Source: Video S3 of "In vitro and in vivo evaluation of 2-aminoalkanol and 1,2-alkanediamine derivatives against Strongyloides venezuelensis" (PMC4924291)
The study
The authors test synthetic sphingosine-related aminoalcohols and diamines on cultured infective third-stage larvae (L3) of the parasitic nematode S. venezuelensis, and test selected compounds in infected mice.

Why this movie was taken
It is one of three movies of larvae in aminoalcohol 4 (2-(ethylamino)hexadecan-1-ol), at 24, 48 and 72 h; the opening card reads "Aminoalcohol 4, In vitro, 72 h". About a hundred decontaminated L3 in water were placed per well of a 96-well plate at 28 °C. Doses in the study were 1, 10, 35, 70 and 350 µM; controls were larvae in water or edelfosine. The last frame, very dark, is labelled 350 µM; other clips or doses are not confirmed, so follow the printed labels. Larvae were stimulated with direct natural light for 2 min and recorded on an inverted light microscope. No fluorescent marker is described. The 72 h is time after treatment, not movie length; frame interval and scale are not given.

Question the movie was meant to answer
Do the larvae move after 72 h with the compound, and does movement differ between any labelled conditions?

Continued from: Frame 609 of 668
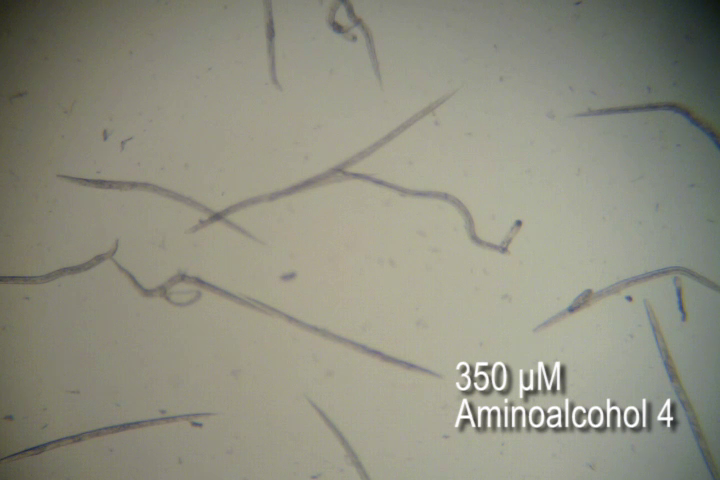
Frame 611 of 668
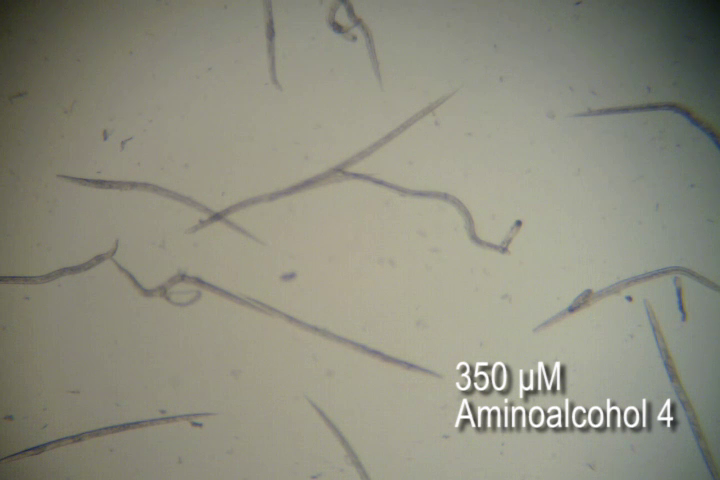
The larvae in 350 µM aminoalcohol 4 remain motionless: every fold, tip and crossing point holds. The interval is only two frames, so it adds little to the longer stillness already seen, and a slight overall dimming of about one percent affects the whole field, so it is not a change in the worms.

The static damage still helps separate death from rest. The pale loop at the sharp bend of the long central-left larva is a closed outline, thinner and clearer than the body beside it. It could be a membrane or cuticle blister, or a strand of tissue pushed out where the body wall gave way, although attached debris is possible. Further along, that larva shows two parallel edges that merge, perhaps cuticle separating from the tissue beneath or simply a second worm lying alongside. Neither feature changes, so I see no ongoing rupture, and any failure probably came earlier.

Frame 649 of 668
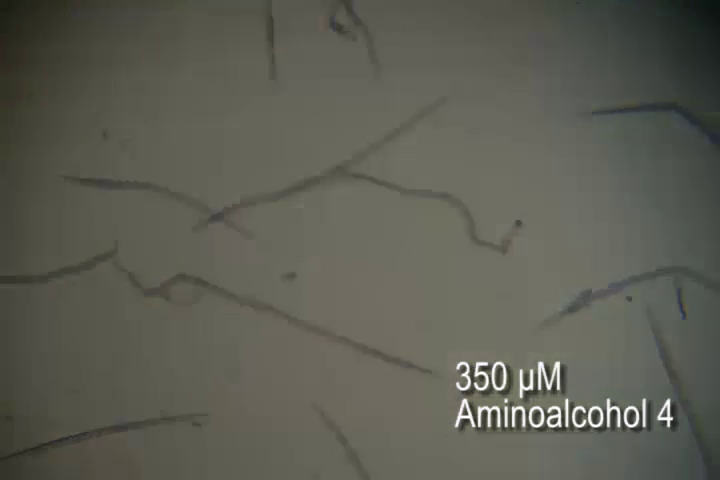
The larvae in 350 µM aminoalcohol 4 stay motionless to the end of their clip: the folded pale end, the granular oval mass, the pale loop and every crossing point hold. The fine tips seem to shorten only as the scene fades out, so that is not retraction.

Across the movie, motor output falls with dose. Controls thrash, 35 µM larvae move sparsely, 70 µM larvae are still apart from one that creeps slightly, and none moves at 350 µM, while some edelfosine-treated larvae still bend at 80 µM. Time matters too: in the companion movies larvae at 70 µM still bent at 24 and 48 h, whereas those at 350 µM were already motionless. The compound may therefore disable the worms gradually at the lower dose, perhaps as membrane disturbance or energy failure outruns repair. The abnormal bodies at 350 µM make death likely there, but at 70 µM only a recovery test after washing could separate paralysis from death. Each dose is also judged from one small field.

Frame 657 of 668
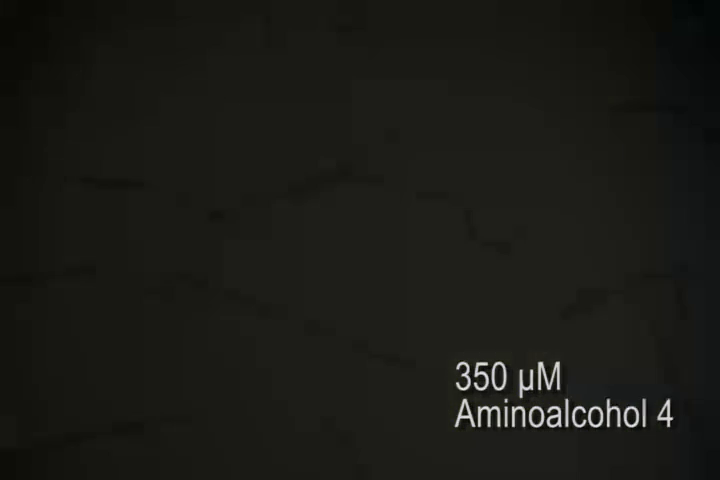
The larvae in 350 µM aminoalcohol 4 show no sign of movement as their clip fades out. While their outlines can still be followed, the folded end, the angular bends and the crossing points all hold their places. The bodies then seem to break into short segments only because the thin, pale parts drop below visibility first, so this is not fragmentation. This stretch adds no new evidence on whether they are dead.

The clearest contrast is at similar concentrations: several larvae still bent in 80 µM edelfosine, while in 70 µM aminoalcohol 4 only one crept slightly. Edelfosine immobilises half of these larvae at about 50 µM in other work [PMC11434980], so a moving minority at 80 µM is not surprising. The aminoalcohol may enter or disrupt the tissues more effectively; positively charged compounds tend to enter and kill these larvae where neutral ones fail [PMC11434980], and its amine is probably protonated in water. Single fields still cannot establish potency, and since movement at 35 µM was already sparse, the loss of motor function may be graded. The study's 1 and 10 µM doses were not shown.

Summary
The infective larva moves when motor neurons drive longitudinal muscles against a pressurised body cavity inside a tough cuticle, using stored lipid as fuel. The movie shows separate groups after 72 h, not one group deteriorating.

- Untreated larvae (about frames 55–169) thrash repeatedly, reverse their bends and coil or uncoil, though some neighbours rest. One beats about once every 24 frames.
- 80 µM edelfosine (171–269): several larvae still bend, one in a slower cycle of about 54 frames whose bend travels along its body. Others stay still, and some carry ragged clumps.
- 35 µM aminoalcohol 4 (271–403): a few larvae bend, hook or slide, mostly slowly, and most hold their poses.
- 70 µM (405–527): the field is still except for one larva that creeps by a fraction of its width; outlines stay largely continuous.
- 350 µM (529–657): none moves, and some bodies are sharply folded or carry attached masses.

Motor output therefore falls with dose. The share of the field that changes is about 28% in controls, 13% in edelfosine, 4% at 35 µM and 0.2% or less at 70 and 350 µM, not corrected for worm number or zoom. The amphiphile probably disturbs membranes or sphingolipid metabolism, but movement cannot identify the target.

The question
The movie answers partly. Movement clearly differs between labelled groups: it is vigorous in controls (frames 55–169), persists in some larvae in 80 µM edelfosine (171–269), is sparse in 35 µM aminoalcohol 4 (271–403), is nearly absent at 70 µM (405–527) and is absent at 350 µM (529–649). The fade by frame 657 adds nothing. In the companion movies, larvae at 70 µM still bent at 24 and 48 h, while those at 350 µM were already still at 24 h.

It does not show whether motionless larvae are dead. Death is likely at 350 µM given the abnormal bodies, but paralysis remains possible at 70 µM. Each condition is one small field, playback speed may differ, the light stimulus is not visible, and 1 and 10 µM are not shown, so neither a threshold nor relative potency can be established. The untreated and edelfosine clips also appear in the 72 h movie for aminoalcohol 6, so they are shared references, not independent repeats.

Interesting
1. Coiling can be active. An untreated larva winds and unwinds (79–163), and a coiled larva at 35 µM shifts its arms while its ring stays closed (353–391). Coiling may be normal behaviour rather than drug-induced spasm. I am fairly sure it is reversible, but less sure of its cause. Tracking individuals before and after dosing would test this.

2. Immobility may precede gross body failure. Larvae at 70 µM are nearly still but largely unbroken, some with granular interiors (405–517), while folds appear at 350 µM (529–609). The 70 µM movement seen at 24 and 48 h suggests gradual failure at that dose, whereas at 350 µM both stillness and kinking are present by 24 h, so their order there is unknown. Nerve, muscle or energy supply may fail before the body wall. My confidence is moderate to low. Time-lapse with a membrane-impermeant dye, ATP and lipid staining, and recovery after washing could establish the order.

3. Clumps occur on edelfosine larvae (171–259). One clumped end stays nearly fixed while the body bends, but another worm swings its clump freely on its tip, so a clump need not anchor the worm. In schistosomes edelfosine damages the tegument [PMC4193788], so leaked contents or damaged cuticle are possible, as is sticky debris. My confidence is low. Washing, electron microscopy and worm-free drug controls would help distinguish these.

